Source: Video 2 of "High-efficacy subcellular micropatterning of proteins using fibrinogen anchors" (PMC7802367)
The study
The authors print proteins on PEG-coated glass in defined shapes (micropatterns), using fibrinogen as an anchor, and test whether such patterns can control cell shape and the distribution of membrane receptors.

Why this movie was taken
It follows live NIH/3T3 mouse fibroblasts landing and spreading on dual patterns. The cells stably express GBP-TM-mScarlet, a synthetic receptor with an extracellular anti-GFP nanobody (GBP), a transmembrane segment and intracellular red mScarlet. TIRF microscopy images only the zone next to the glass. Left column: the printed pattern, with the outer adhesive region (fibronectin plus fibrinogen-Alexa647) in cyan and streptavidin-GFP-GFP, bound to a central fibrinogen-biotin region, in green. Right column: GBP-TM-mScarlet in magenta, same field. Top row: control, no streptavidin-GFP-GFP added. Bottom row: with streptavidin-GFP-GFP. The printed clock runs from 0 to 39 min over 10 frames; the exact frame interval is not stated. Scale bar 10 µm.

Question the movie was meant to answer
How is the receptor distributed at the cell's lower surface over time as cells spread, with and without GFP in the pattern?

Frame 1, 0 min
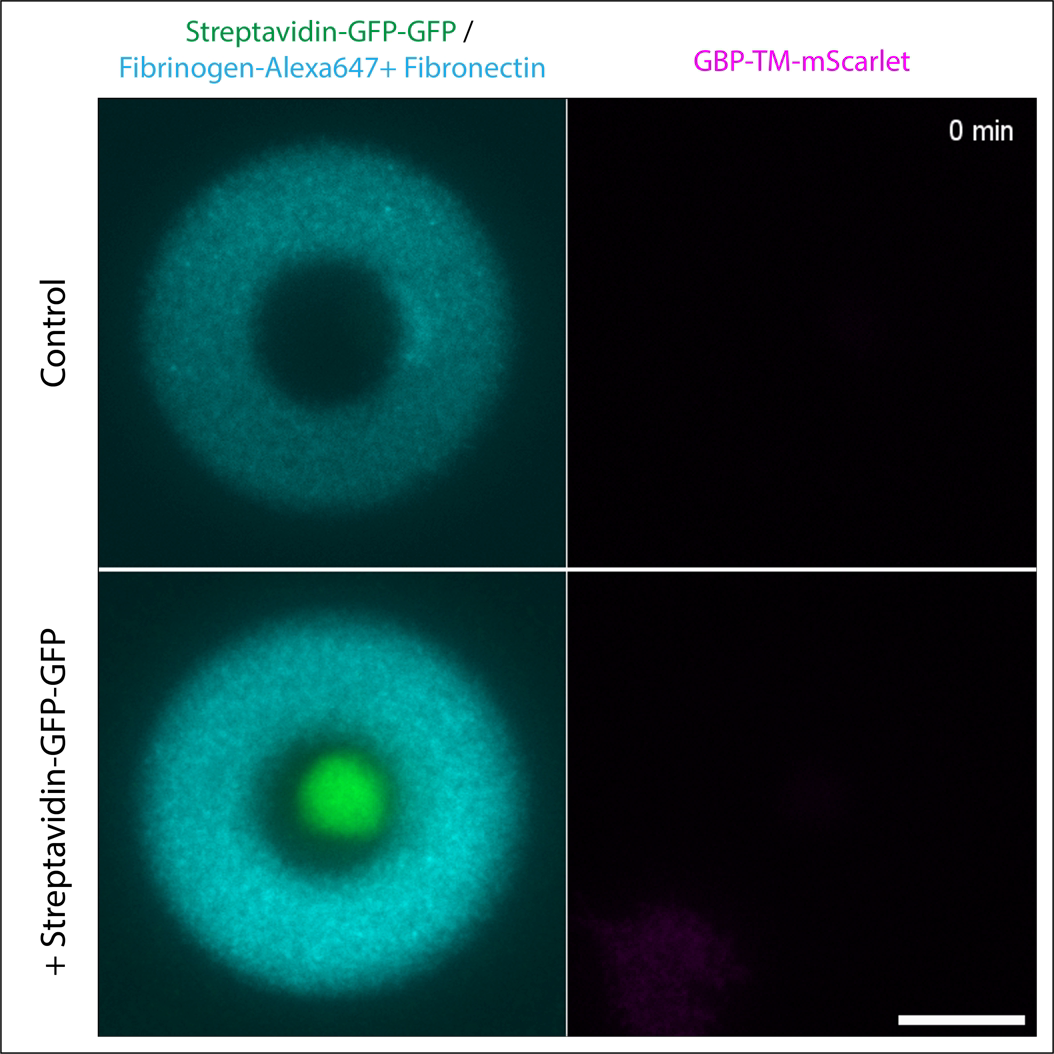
Each NIH/3T3 fibroblast is about to settle on a surface that gives its membrane two separate instructions. On the fibronectin ring, integrins can bind, link to actin and support protrusion, so the cell should flatten over the adhesive area, while PEG outside the pattern resists attachment. The synthetic receptor GBP-TM-mScarlet has no known role in adhesion. It should diffuse in the plasma membrane until its extracellular nanobody meets immobilised GFP, which binds it tightly. The experiment therefore asks whether a ligand spot can trap receptors locally while the ring sets cell shape. In the control, the same receptor has nothing to bind, so it reports how membrane spreads over the glass.

At 0 min the control cell has formed no clear contact. Its ring surrounds a centre without GFP, and only a trace of mScarlet lies near the inner edge, probably a rounded cell just reaching the evanescent field. In the GFP condition, GFP fills a compact spot inside the ring's hole. A dim receptor-bearing contact, already more than 10 µm across, lies mostly outside the ring's outer border, away from that spot; whether it belongs to the cell that will spread here is unclear. The barely detectable signal over the GFP follows the spot closely, so slight bleed-through is likelier than first contact, and receptor capture cannot yet be claimed.

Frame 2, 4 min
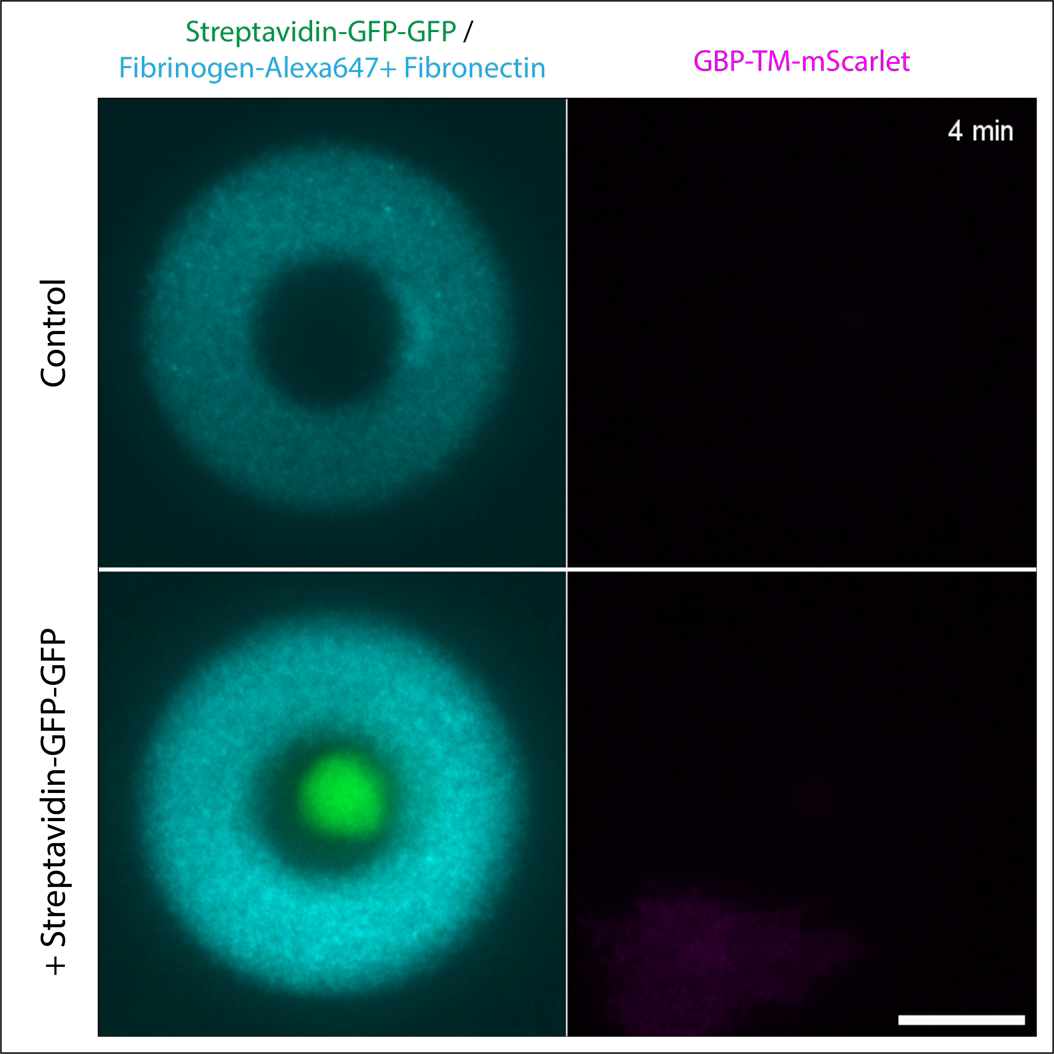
In the GFP condition, the cell at the ring's outer border has begun to spread, and it is advancing along the adhesive ring rather than toward the GFP. Its receptor-bearing membrane has pushed a tapering protrusion roughly 10 µm along the fibronectin in about 4 min, while its edge facing the hole has moved much less. This speed and direction fit actin-driven protrusion stabilised by new integrin contacts, although neither actin nor integrin is labelled. Part of the cell still lies beyond the printed ring, so it may be resting loosely there or attached to something outside the view.

GBP-TM-mScarlet is dim and fairly even across this footprint, as expected for free receptor carried along with the membrane. The footprint has not reached the GFP, and the trace over the spot has not clearly grown, so capture has not been tested by this cell. In the control, the faint trace has not developed into a contact, so that cell has yet to start spreading.

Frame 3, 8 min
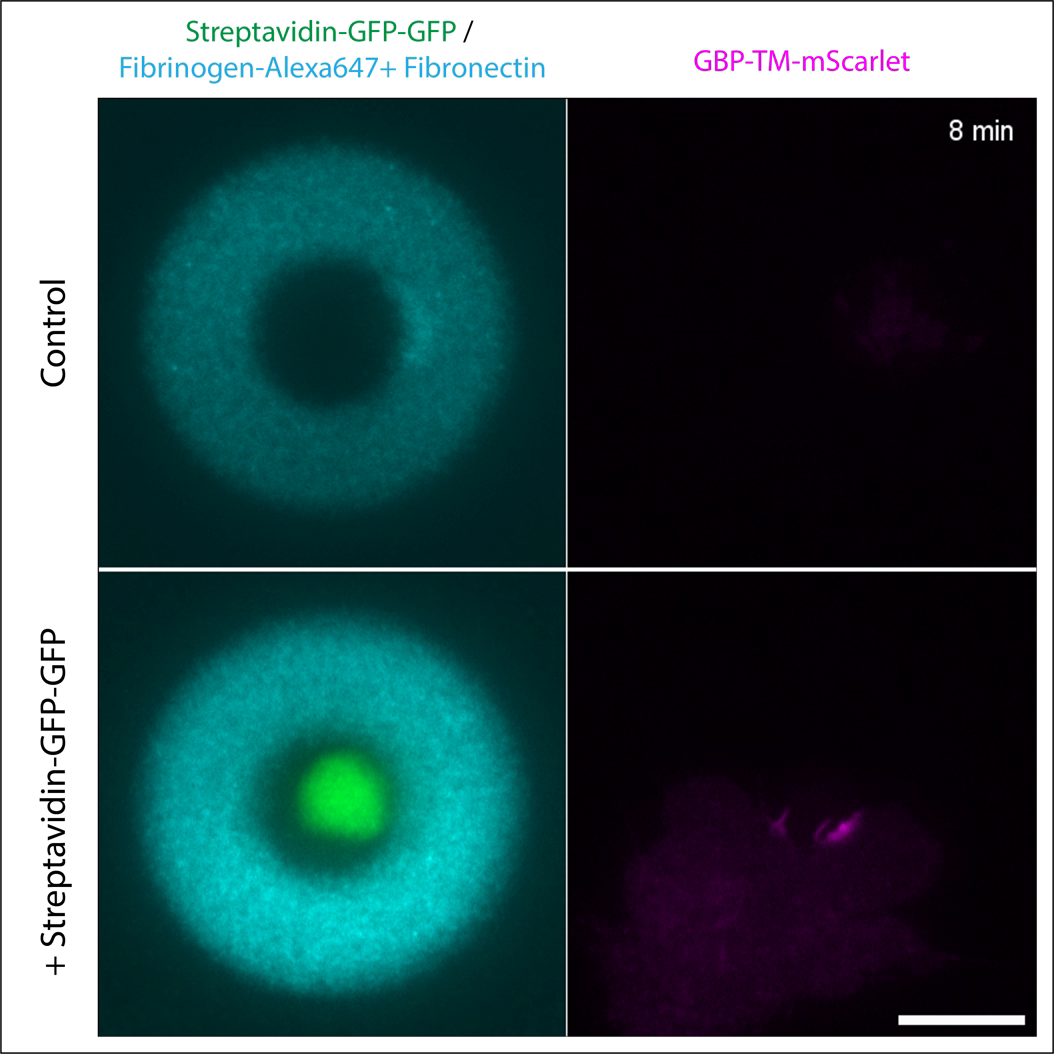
In the GFP condition, receptor capture has probably begun: the fibroblast has reached the near rim of the GFP spot, and GBP-TM-mScarlet is sharply enriched there in a few short streaks. The rest of its footprint, including the part on fibronectin, stays dim and nearly even, so membrane contact alone does not concentrate the receptor. The nanobody probably binds GFP wherever membrane touches it, and receptors diffusing in from nearby stay trapped. The streaks suggest that narrow fingers or folds touch first, rather than a flat sheet; folded membrane could add some brightness, but their position on the GFP favours binding. Most of the spot is still uncovered.

The cell now also advances inward, by roughly 8 µm, with broad lobes on the ring flanking the hole. This is the cell first seen at the outer border. The control cell has just formed a small, faint contact near the ring's inner edge, without bright streaks, but it is too early in spreading for a fair comparison.

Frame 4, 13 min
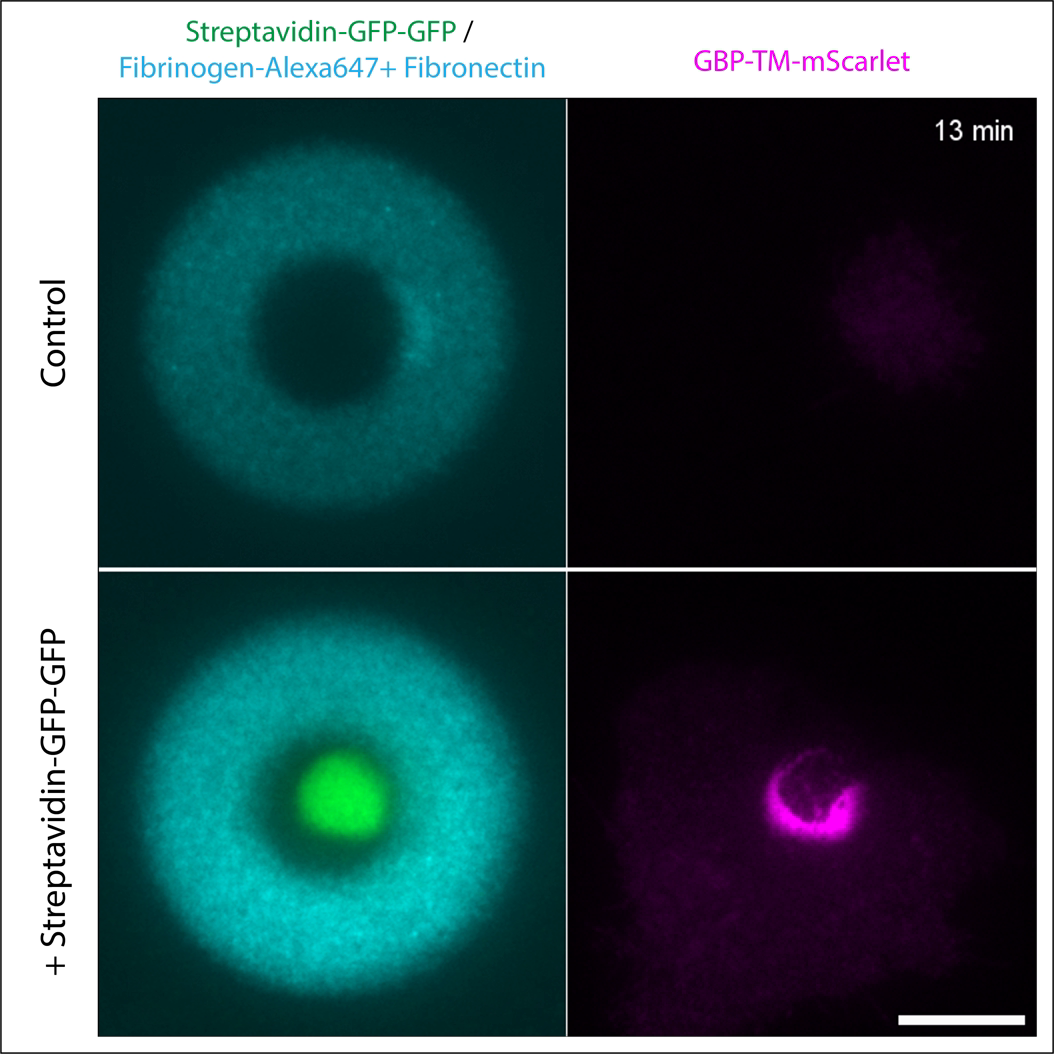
In the GFP condition, the receptor capture that was only probable at 8 min is now clear. The separate streaks have become a continuous, very bright crescent of GBP-TM-mScarlet that follows the GFP spot's outline, so folded membrane alone is no longer a good explanation. The spot is filling from its rim: the band is thickest toward the cell body, thins to a line along the far rim and leaves the centre dim.

Receptors diffusing in from surrounding membrane are probably bound by the first free GFP they meet, leaving few to reach the middle; the body side has the largest supply. Alternatively, membrane over the centre may still be held off the glass, although faint speckles there suggest some contact.

The fibroblast has meanwhile spread about 9 µm farther along the ring beside the hole, with dim, even receptor. The control contact has grown to roughly 12 µm without local enrichment, but has barely entered the hole.

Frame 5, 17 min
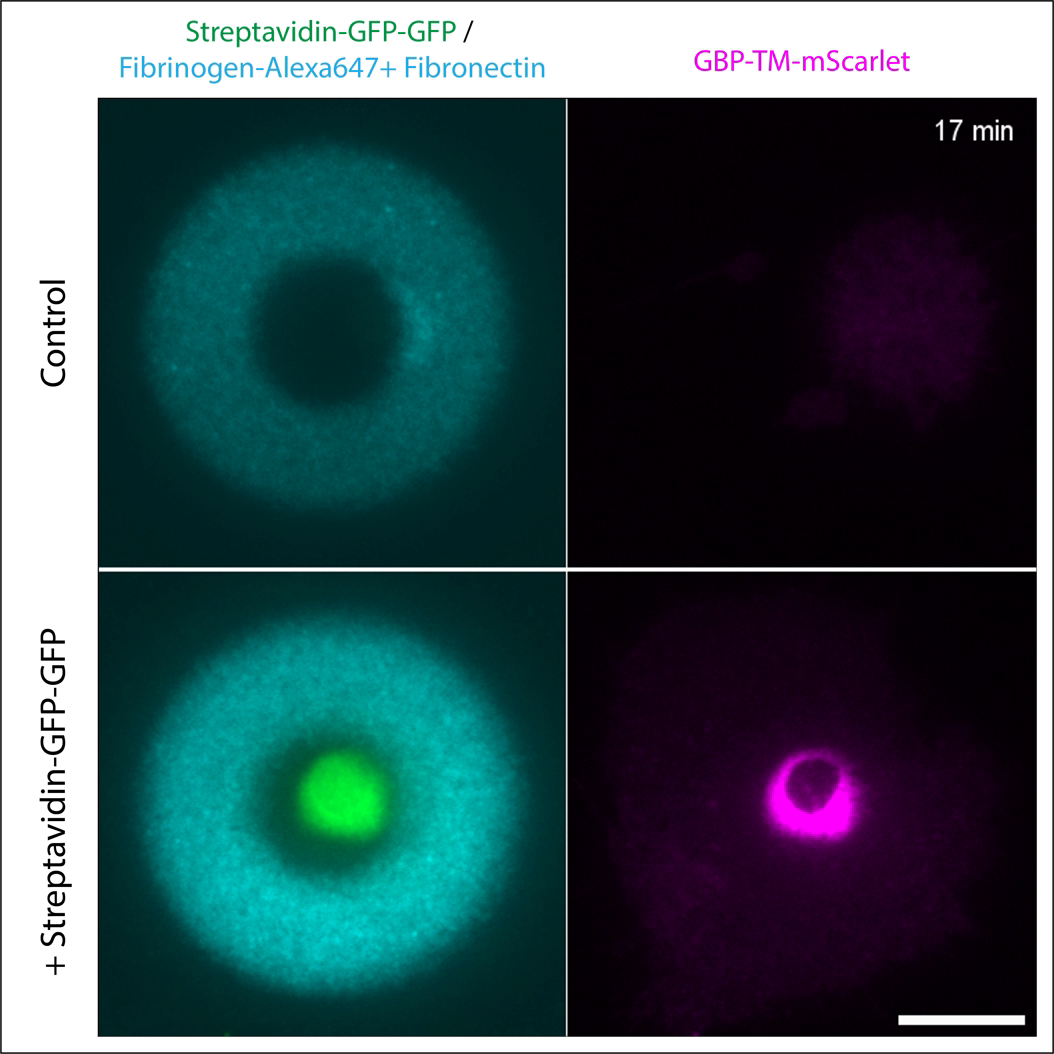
In the GFP condition, captured GBP-TM-mScarlet now rings the whole spot: the crescent has closed along the far rim and thickened inward, most toward the cell body, leaving a dimmer centre about 4 µm across. The fibroblast has also spread past the spot, so receptors can now arrive from surrounding membrane on every side, and the far rim has thickened from a line to a band. While its front advances, the cell has begun to withdraw the foothold beyond the ring where it first landed.

This inward filling, with a sharp inner border, fits tight binding limited by receptor supply: incoming receptors probably stop at the first free GFP, so the filled zone advances as outer sites saturate. The centre is dim only beside the ring of captured receptor; it is mottled and roughly three times brighter than membrane over the fibronectin. Glare from the bright rim adds to this, but membrane is probably already close to the GFP there and has bound some receptor. That weakens, without excluding, the idea that membrane is zippering onto the glass from the rim.

The control contact has enlarged to about 13 by 16 µm, with its edge overlapping the hole, and two small patches have appeared along the ring's inner edge, probably protrusions finding fibronectin. None shows receptor enrichment.

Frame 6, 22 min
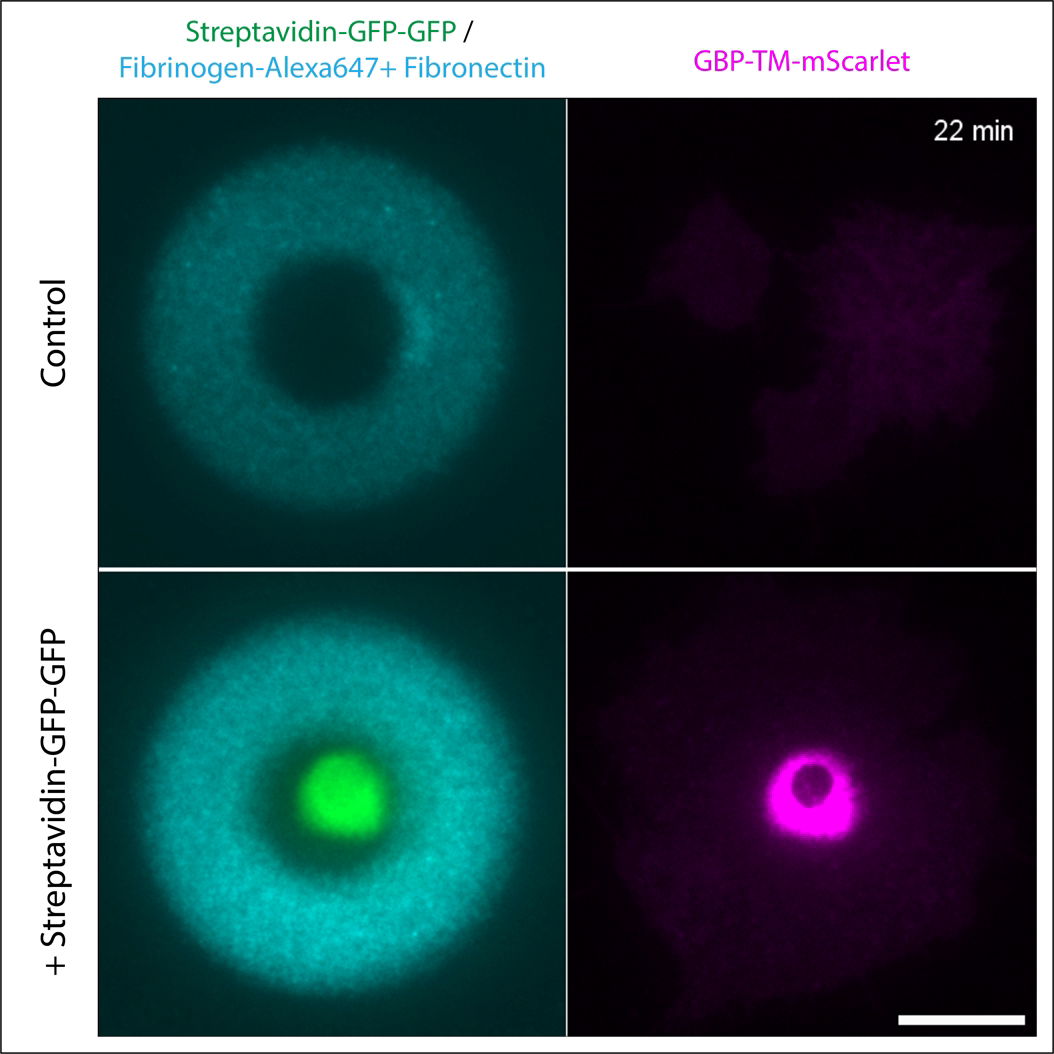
In the GFP condition, the receptor-filled zone keeps closing inward: the dim centre has shrunk from about 4.1 to 3.2 µm across, leaving roughly 40% less unfilled area. The front now advances by a similar amount on all sides, whereas filling was earlier strongest toward the cell body. This fits a more even receptor supply, because the fibroblast has filled most of its remaining notch and now covers nearly the whole ring. The inner border stays sharp, as expected if arriving receptors bind the first free GFP, and the centre itself brightens, though slow membrane zippering remains possible. The cell is meanwhile abandoning its first landing place: the foothold beyond the ring has lost nearly half its area, so the footprint gains fibronectin on one side while giving up PEG on the other. Myosin-driven retraction from a poorly adhesive surface is a likely cause, but nothing here reports it.

In the control, spreading has accelerated. The main contact has widened over the fibronectin, one small patch has grown and merged with it, and the other now measures about 10 µm across at the ring's inner edge. They are probably parts of one cell bridging the hole. GBP-TM-mScarlet stays faint throughout, including where membrane enters the hole, so greater contact area alone does not concentrate it.

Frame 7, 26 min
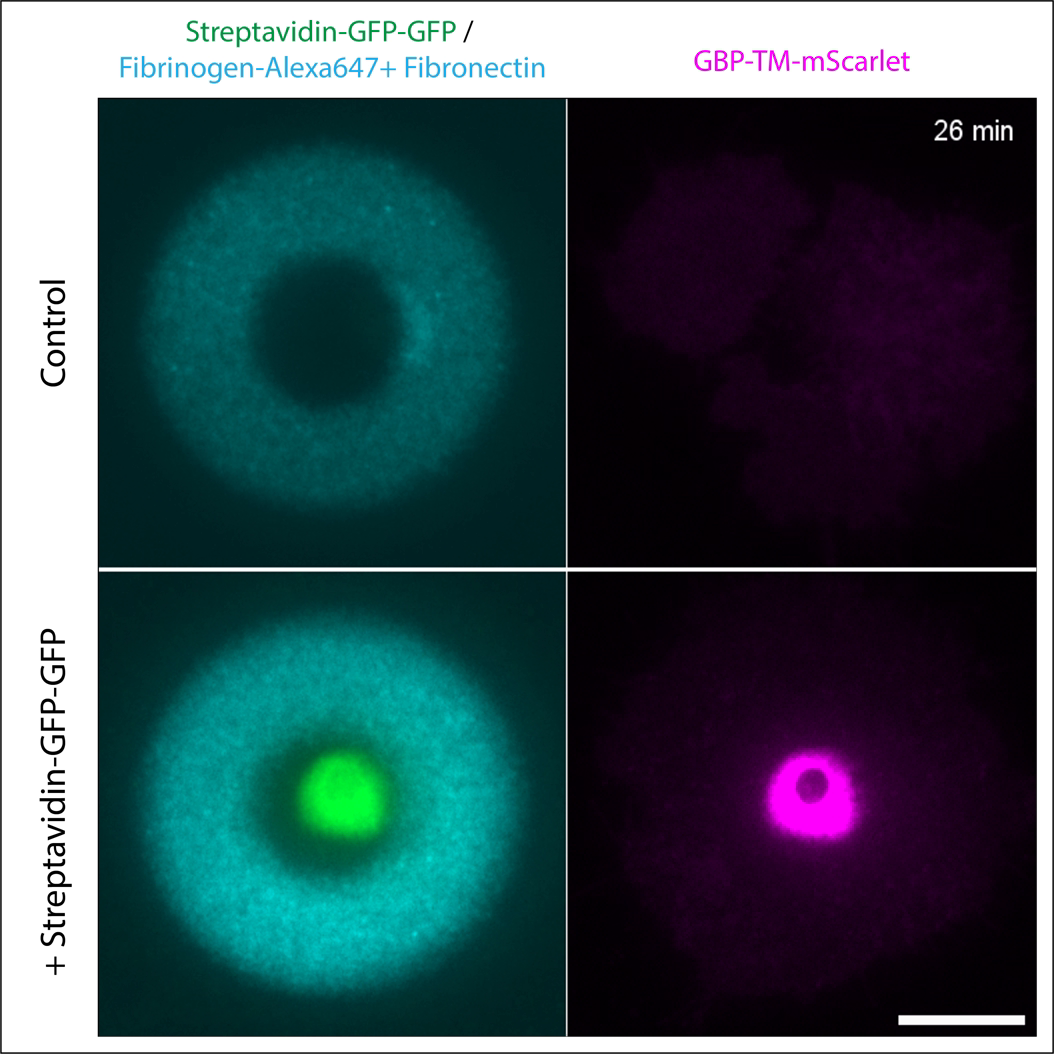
In the GFP condition, GBP-TM-mScarlet keeps filling the spot evenly from all sides: the dim centre shrinks from about 3.2 to 2.5 µm across, so the front advances 0.3 to 0.4 µm, almost as far as in the previous interval. Less new area is filled mainly because the front's perimeter is shorter. The cell's free receptor is probably being drawn down a little, since membrane far from the spot has dimmed by some 15% since 17 min while the control's established contact has not; this loss has not yet clearly slowed the front. The centre is still dim beside the filled zone, but it has brightened steadily and is now more than four times brighter than membrane over fibronectin. Glare from the surrounding ring contributes, yet some receptor probably reaches GFP ahead of the sharp front, which would require membrane already close to the glass there. The foothold beyond the ring is now mostly withdrawn, so the cell's outline comes closer to the ring's.

The control fibroblast spreads quickly. Its separate patch has grown to about 15 µm across, and another broad lobe has advanced along the fibronectin, so contacts now flank most of the hole, leaving part of it and a narrow cleft dark. Its receptor remains faint, with only fine mottling, so extensive contact and overlap with the hole do not gather it without GFP.

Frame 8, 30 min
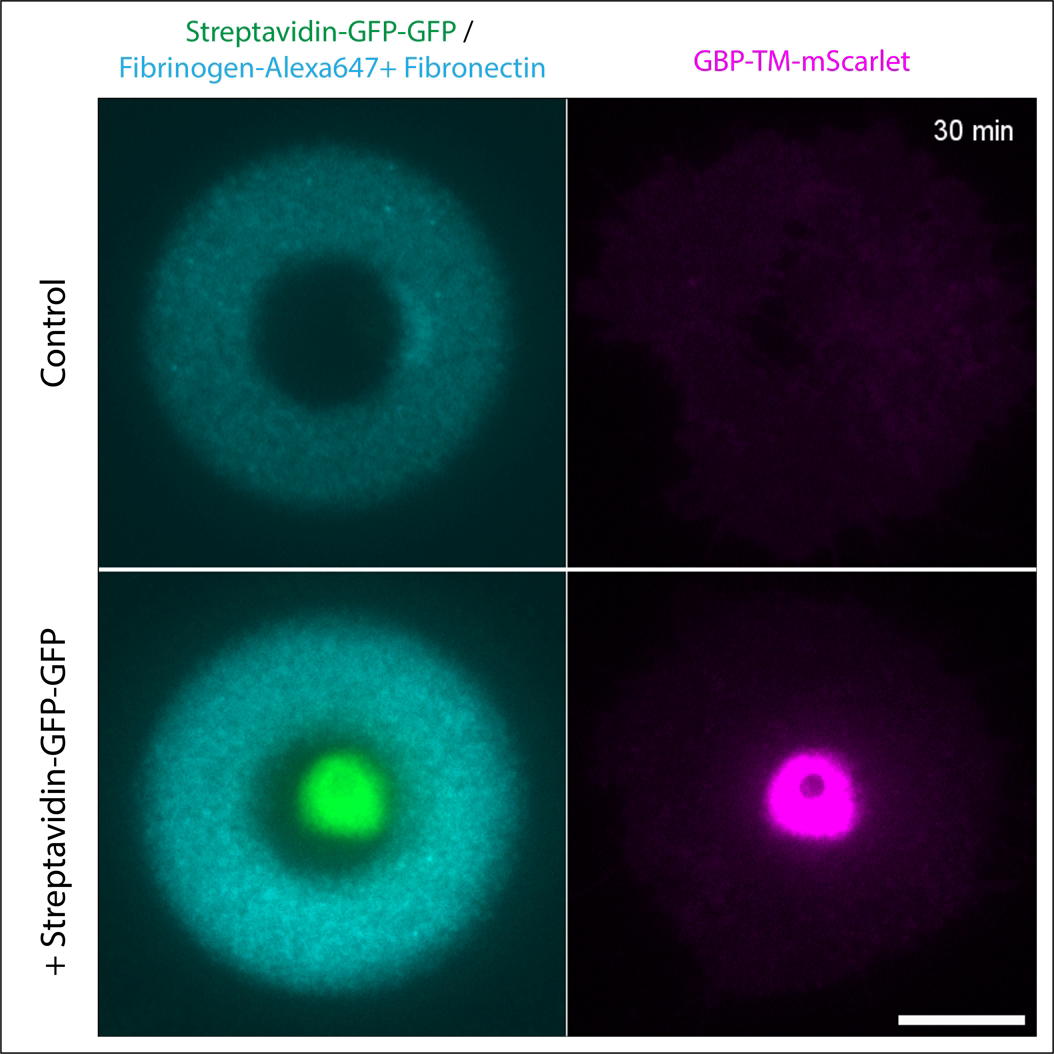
In the GFP condition, GBP-TM-mScarlet keeps binding inward. The dim centre has shrunk evenly from about 2.5 to 1.9 µm across, leaving over 40% less unfilled area. The front moves nearly as fast as in the last interval, so the smaller area filled now partly reflects its shrinking perimeter, not only a depleted receptor pool. The centre is also brighter, probably because more receptors reach it before the sharp front closes, which would require membrane already close to the GFP. Glare from the nearer bright rim weakens this argument against zippering.

The control fibroblast has fused its lobes into one continuous contact, supporting the one-cell reading. It has closed most of the cleft, leaving a few dark gaps of unattached membrane over and beside the hole. Its spiky edge overshoots the ring by several micrometres in places, so PEG confines it imperfectly, while one sector of fibronectin remains uncovered. Its receptor stays faint where membrane now spans most of the GFP-free hole, making the comparison much fairer: spreading alone does not gather it.

